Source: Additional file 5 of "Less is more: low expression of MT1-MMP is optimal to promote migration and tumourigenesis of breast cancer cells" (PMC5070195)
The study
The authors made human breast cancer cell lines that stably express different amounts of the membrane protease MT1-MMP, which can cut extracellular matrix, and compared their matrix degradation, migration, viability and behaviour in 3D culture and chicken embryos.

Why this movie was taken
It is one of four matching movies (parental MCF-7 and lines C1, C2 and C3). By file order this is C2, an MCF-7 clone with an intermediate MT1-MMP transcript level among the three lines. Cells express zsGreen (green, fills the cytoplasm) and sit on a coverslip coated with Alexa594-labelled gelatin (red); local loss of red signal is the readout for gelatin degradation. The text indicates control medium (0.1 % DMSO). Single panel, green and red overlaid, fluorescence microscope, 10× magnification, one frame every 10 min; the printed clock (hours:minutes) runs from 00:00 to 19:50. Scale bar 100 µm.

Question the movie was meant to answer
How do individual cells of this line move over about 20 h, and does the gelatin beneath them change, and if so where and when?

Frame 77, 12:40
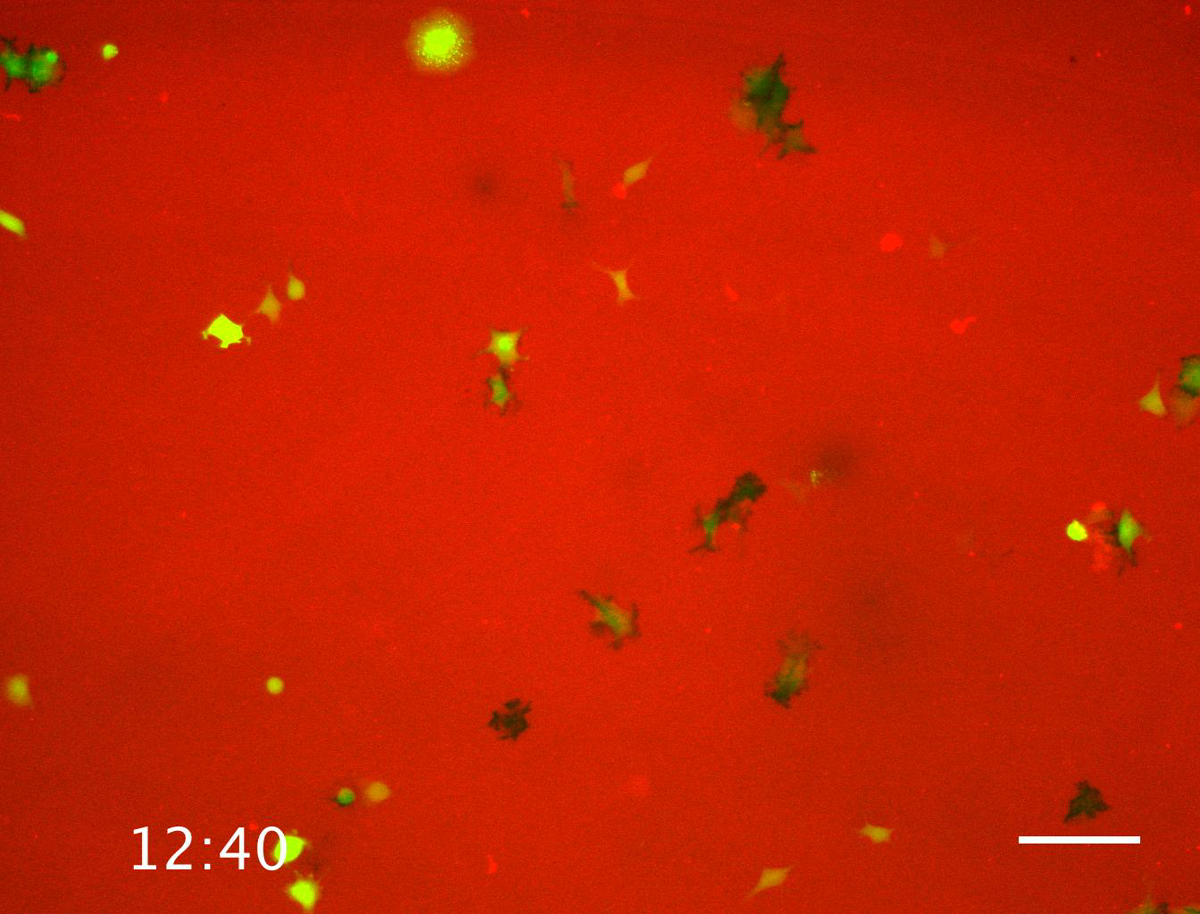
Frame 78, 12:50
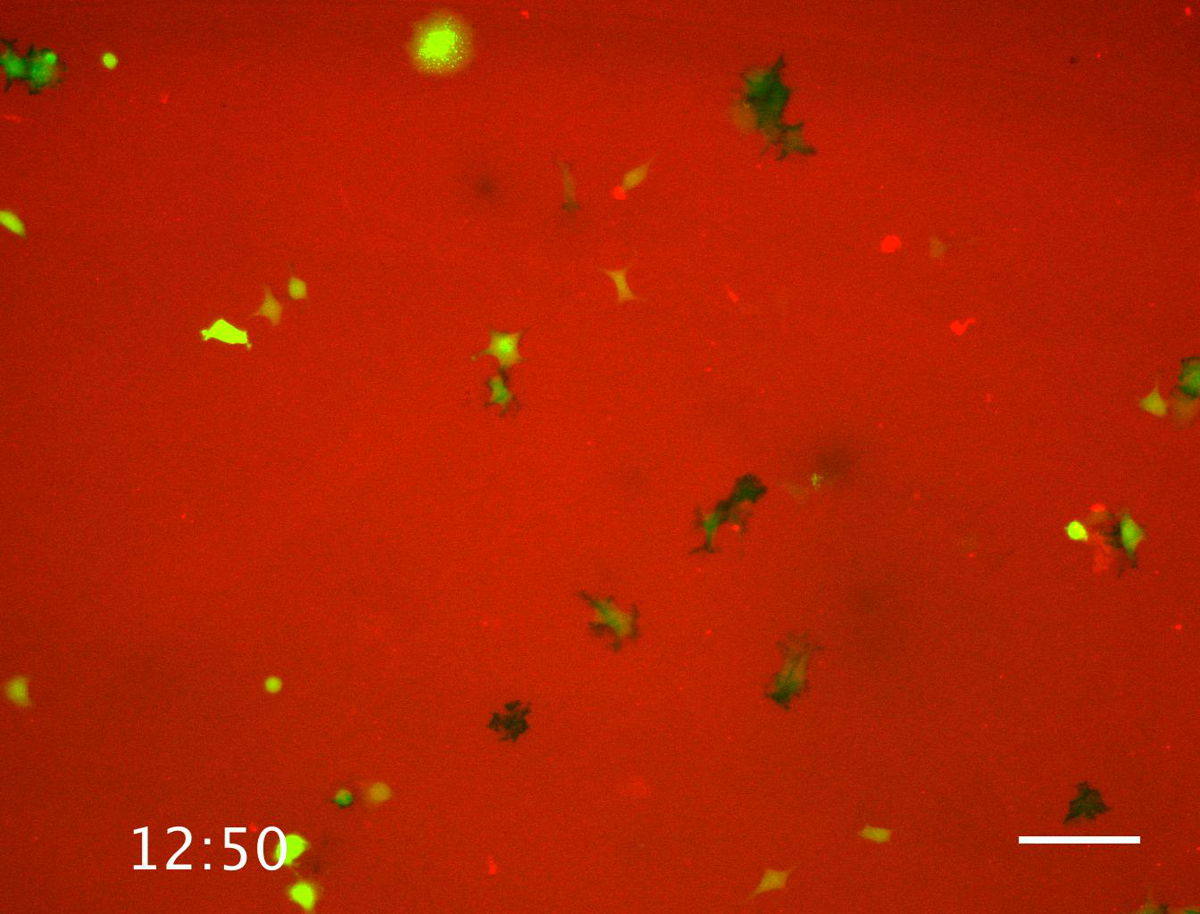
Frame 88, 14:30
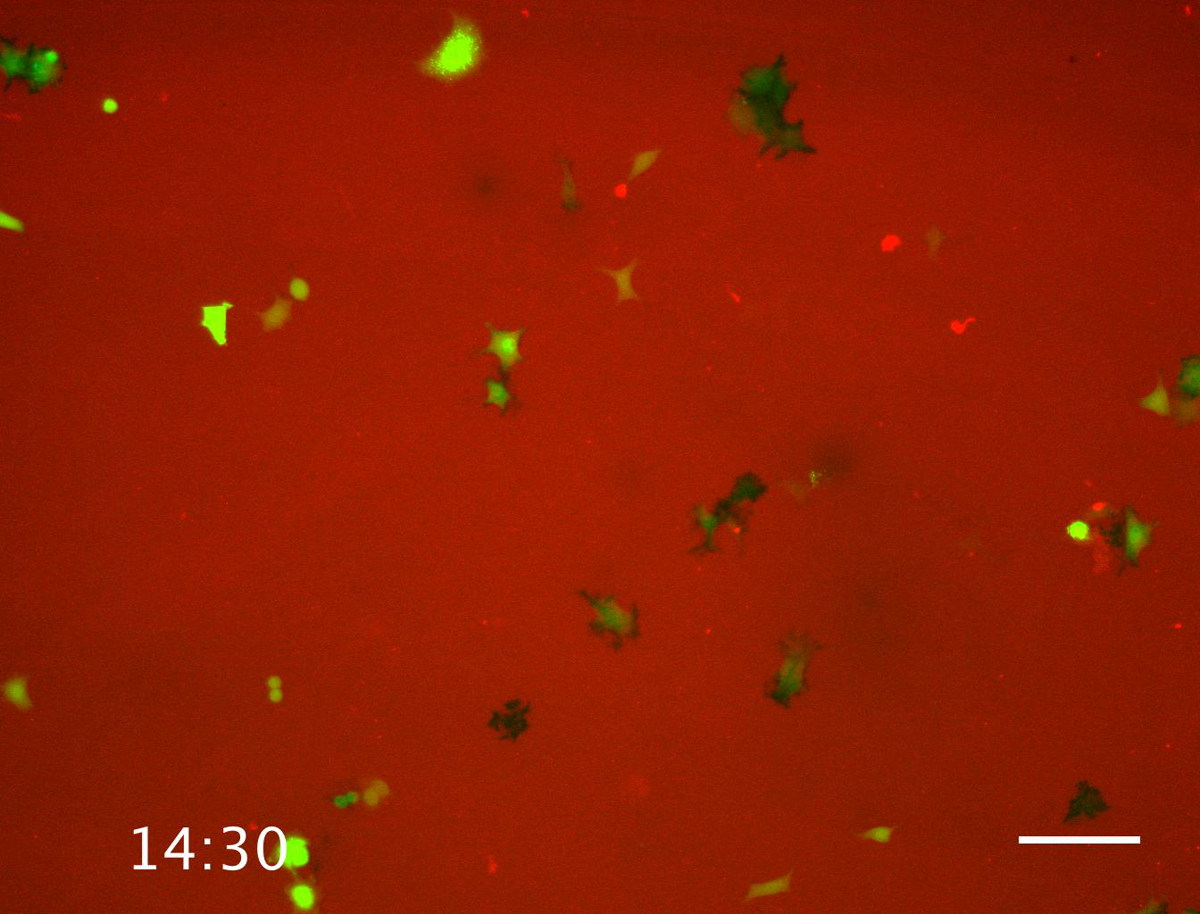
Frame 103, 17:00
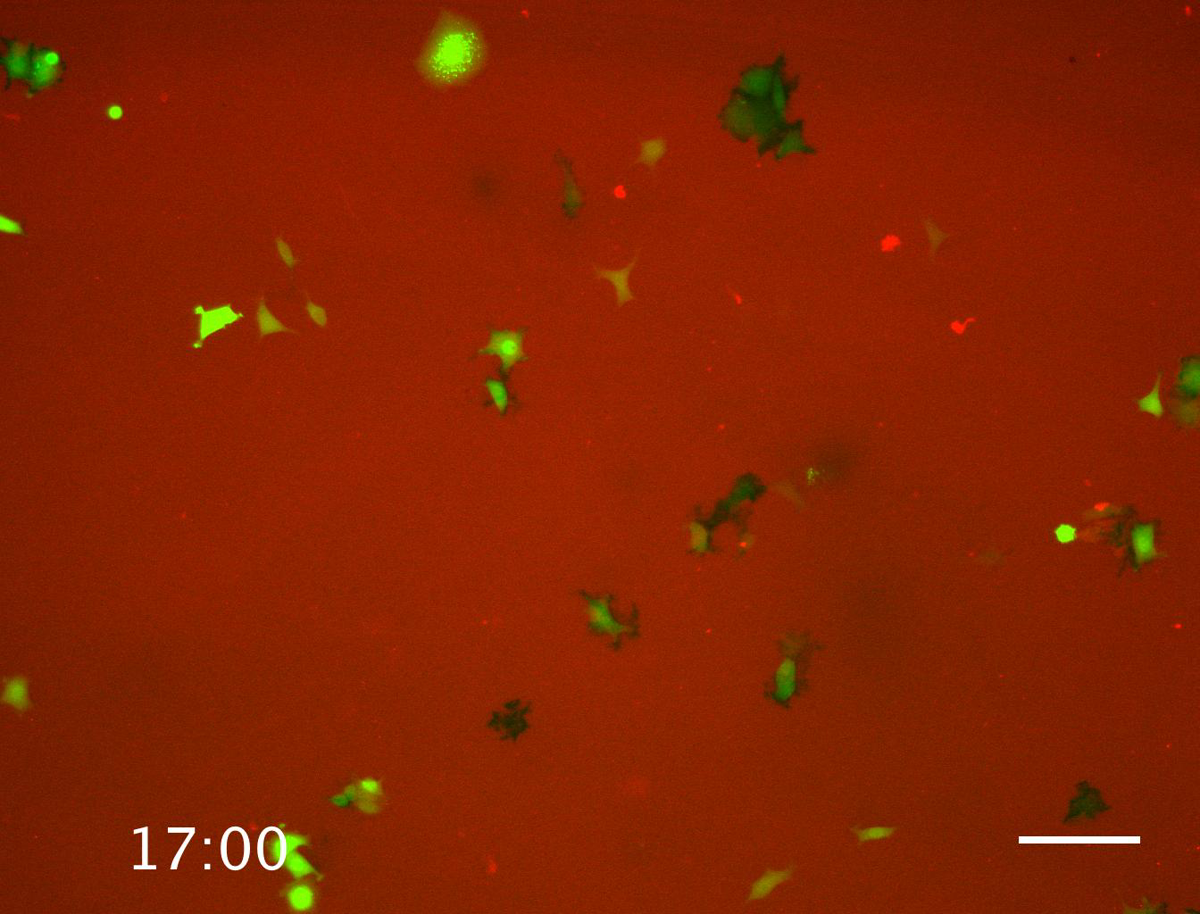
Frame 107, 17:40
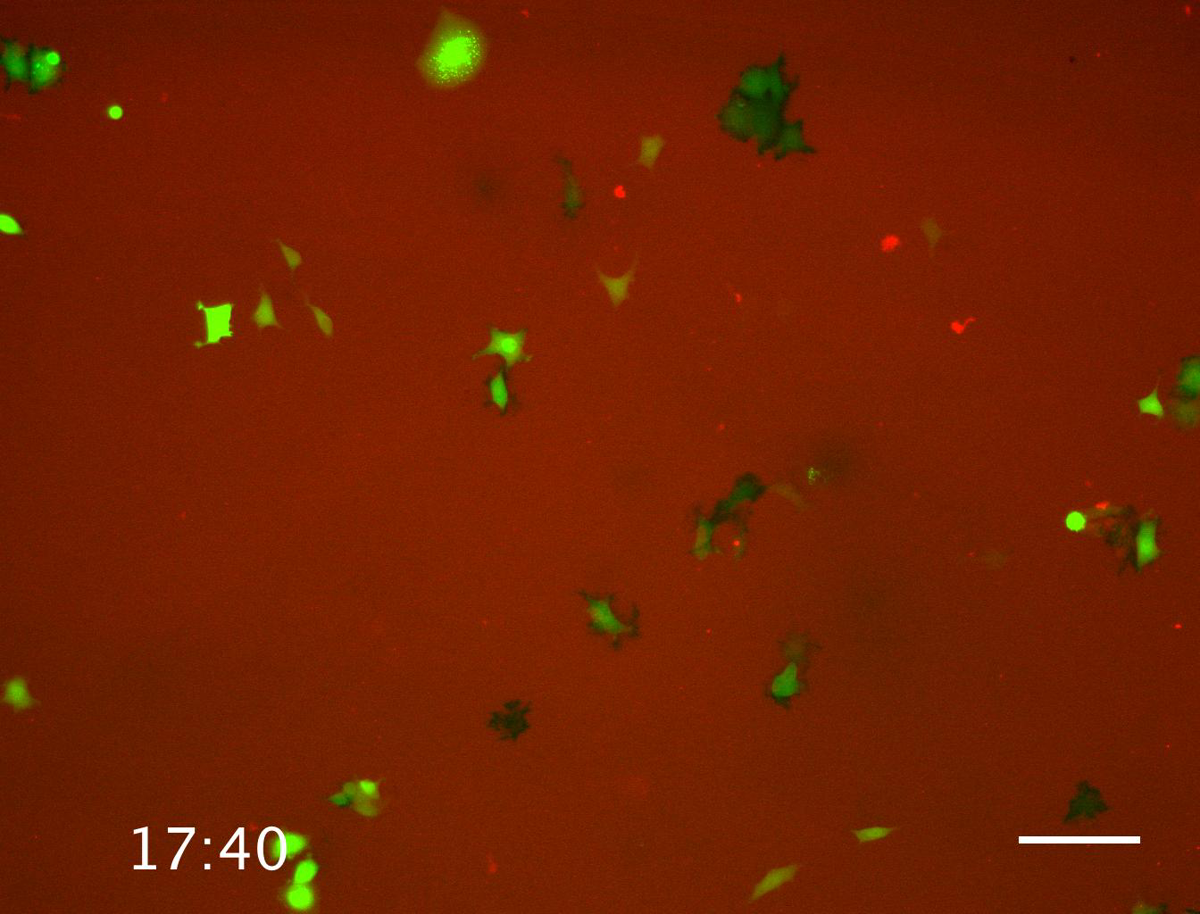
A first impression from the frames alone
A long-resident, non-digesting cell appears to switch on digestion after many hours. In the sheets a dim cell overlies gelatin of nearly normal brightness at the flank of the digested zone from about 05:40-09:00 to about 14:10. Between about 14:40 and 16:20 the gelatin under it darkens into a scalloped footprint that merges with the old patch. Contact time alone fits poorly, because other cells cut within about half an hour of settling. Inference: surface MT1-MMP delivery, expression or activation can change within a cell, perhaps triggered by spreading or by contact with a digesting neighbour. Alternatives: a different cell moved in, a neighbour slid beneath it, or slow cutting crossed the visible threshold.

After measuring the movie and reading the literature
A settled cell starts digesting gelatin hours later
In one breast cancer cell of a line carrying extra MT1-MMP, the gelatin underneath stayed nearly intact for about eight hours after settling and was then removed quickly from a sharp moment on, with no other cell seen to take its place.

The mechanism could not be tested: neither MT1-MMP, adhesion nor nuclei were imaged. What is measured is one cell.

In line C2, a bright round cell in the top cluster divides at frames 24-27. The products re-spread as a sheet that resolves into two lobes, probably sisters (n = 1 pair, inferred from shape). Gelatin under the left lobe loses about a tenth of its signal during re-spreading, then stalls near 0.87 of background until frame 80. At frame 84 (13:50) loss speeds up about 23-fold and the signal reaches 0.30 by the end. Steady-line and exponential models fit far worse. Cell-free controls stay flat and seven non-digesting cells do not darken the red. Strongly darkened area on the left goes from 76 to 1244 px between frames 81 and 111; on the sister's side it was already 1004 px at frame 81, partly because earlier cells had cut that ground.

The lobe and a bright speck persist through onset, so replacement is unlikely. Its edge advances only after onset, so spreading is a poor trigger. Contact alone is not sufficient, as the lobes touched for about eight hours.

Several results limit this reading. The core breaks at 83.5 and the outer edge at 91.5, an outward course that a thin extension from the sister could also produce. Background red falls across the onset, although ratios in controls do not. The cell brightens relative to its sister as it begins. A film that releases label only after many cuts remains possible.

Three other cells accelerate late: two in C2 (frames 70 and 87.5) and one in C1 (66-67, clear only in a window chosen afterwards). Six regions were picked by eye; one was rejected and the sister is nearly steady. In the automatic map long waits occur in 2 of 16 C2 patches and 1 of 20 C1 patches. Their clustering in time leaves a shared culture trigger open. Parental and C3 movies hardly digest, so they cannot test timing. Two of these cells rounded about seven hours later, a lead only.

Fig. 6c already plots more cells degrading with time, so late starters are implicit; no single-cell timing appears in the passages read. Degradation that turns on and off within cells is known for invadopodia. This is a real, ordinary-to-interesting new case; the first reader's change within the cell is favoured, its MT1-MMP cause is not shown.

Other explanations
(1) Sister or neighbour extends beneath it: FOR, onset runs from inside (f83.5) to edge (f91.5), and the plateau is darker toward the sister; AGAINST, the lobe boundary stays visible and no displacement is seen; thin lamellae are unresolved at 10x. About 12 %. (2) Film nonlinearity, label released only after enough cuts: AGAINST, near-flat for 40 frames, while satellite and sister regions lose red about steadily; not excluded. About 12 %. (3) Replacement by another cell: lobe and speck persist. About 3 %. (4) Illumination or rescaling: background falls across the onset, but cell-free controls stay flat, non-digesting cells do not darken and floor subtraction gives the same break. About 3 %. (5) Shared culture trigger (soluble protease, medium, light): FOR, three C2 breaks fall at f70-88 and the C1 break at f66-67; AGAINST, satellite slows rather than accelerates and the sister shows no matching break. It would still act through the cells; not excluded. (6) Spreading as trigger: edge advances after onset, though the lobe's brightness changes near onset. (7) Contact with a digesting neighbour: not sufficient, as contact lasted about 8 h; delayed effect not excluded. (8) Cell-cycle phase: two cells (C2 top, C1 top-edge) round up about 7 h after their breaks; n = 2, post hoc, and the focal cell is not seen to divide again.

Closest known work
Nearest opened: PMC13105138 (passages, preprint): breast cancer cells degrade gelatin in a cell-cycle-dependent way (G2 in early E/M 4T1, G1 in mesenchymal lines), and its introduction describes oscillation between degrading and migratory states. Same: degradation turns on and off within cells. Differs: punctate invadopodia, other lines, no long wait in a stationary cell. PMC10006204 (passages): 24 h time-lapse of A375 melanoma on labelled gelatin, cortactin arrives minutes before degradation; differs, single invadopodia. PMC5070195 (source, passages): rising fraction of degrading cells, no within-cell kinetics. PMC3325185 (abstract opening only): MT1-MMP turnover at invadopodia. Left as new: one measured abrupt late onset in a settled MCF-7 MT1-MMP cell and its contrast with a probable sister. Searches cover titles and abstracts only.

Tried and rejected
Shading and bleed-through, drift of at most about 1.5 px and floor offset do not explain the onset. The C1 cluster cell at (1042,157) is a late arrival, green absent until about f65. The C1 top-edge break is weak over the whole series (dBIC 11, f56.5) and clear only in windows chosen after seeing the curve (dBIC 97-101). The residence map gave median waits of 2 frames in C2 and 9 in C1, with 5.5 % and 2.5 % of blocks above 6 h; it misses dim cells and is only a rough contrast. My earlier wording that onset preceded the background fall, and that the footprint darkened nearly at once, is withdrawn.

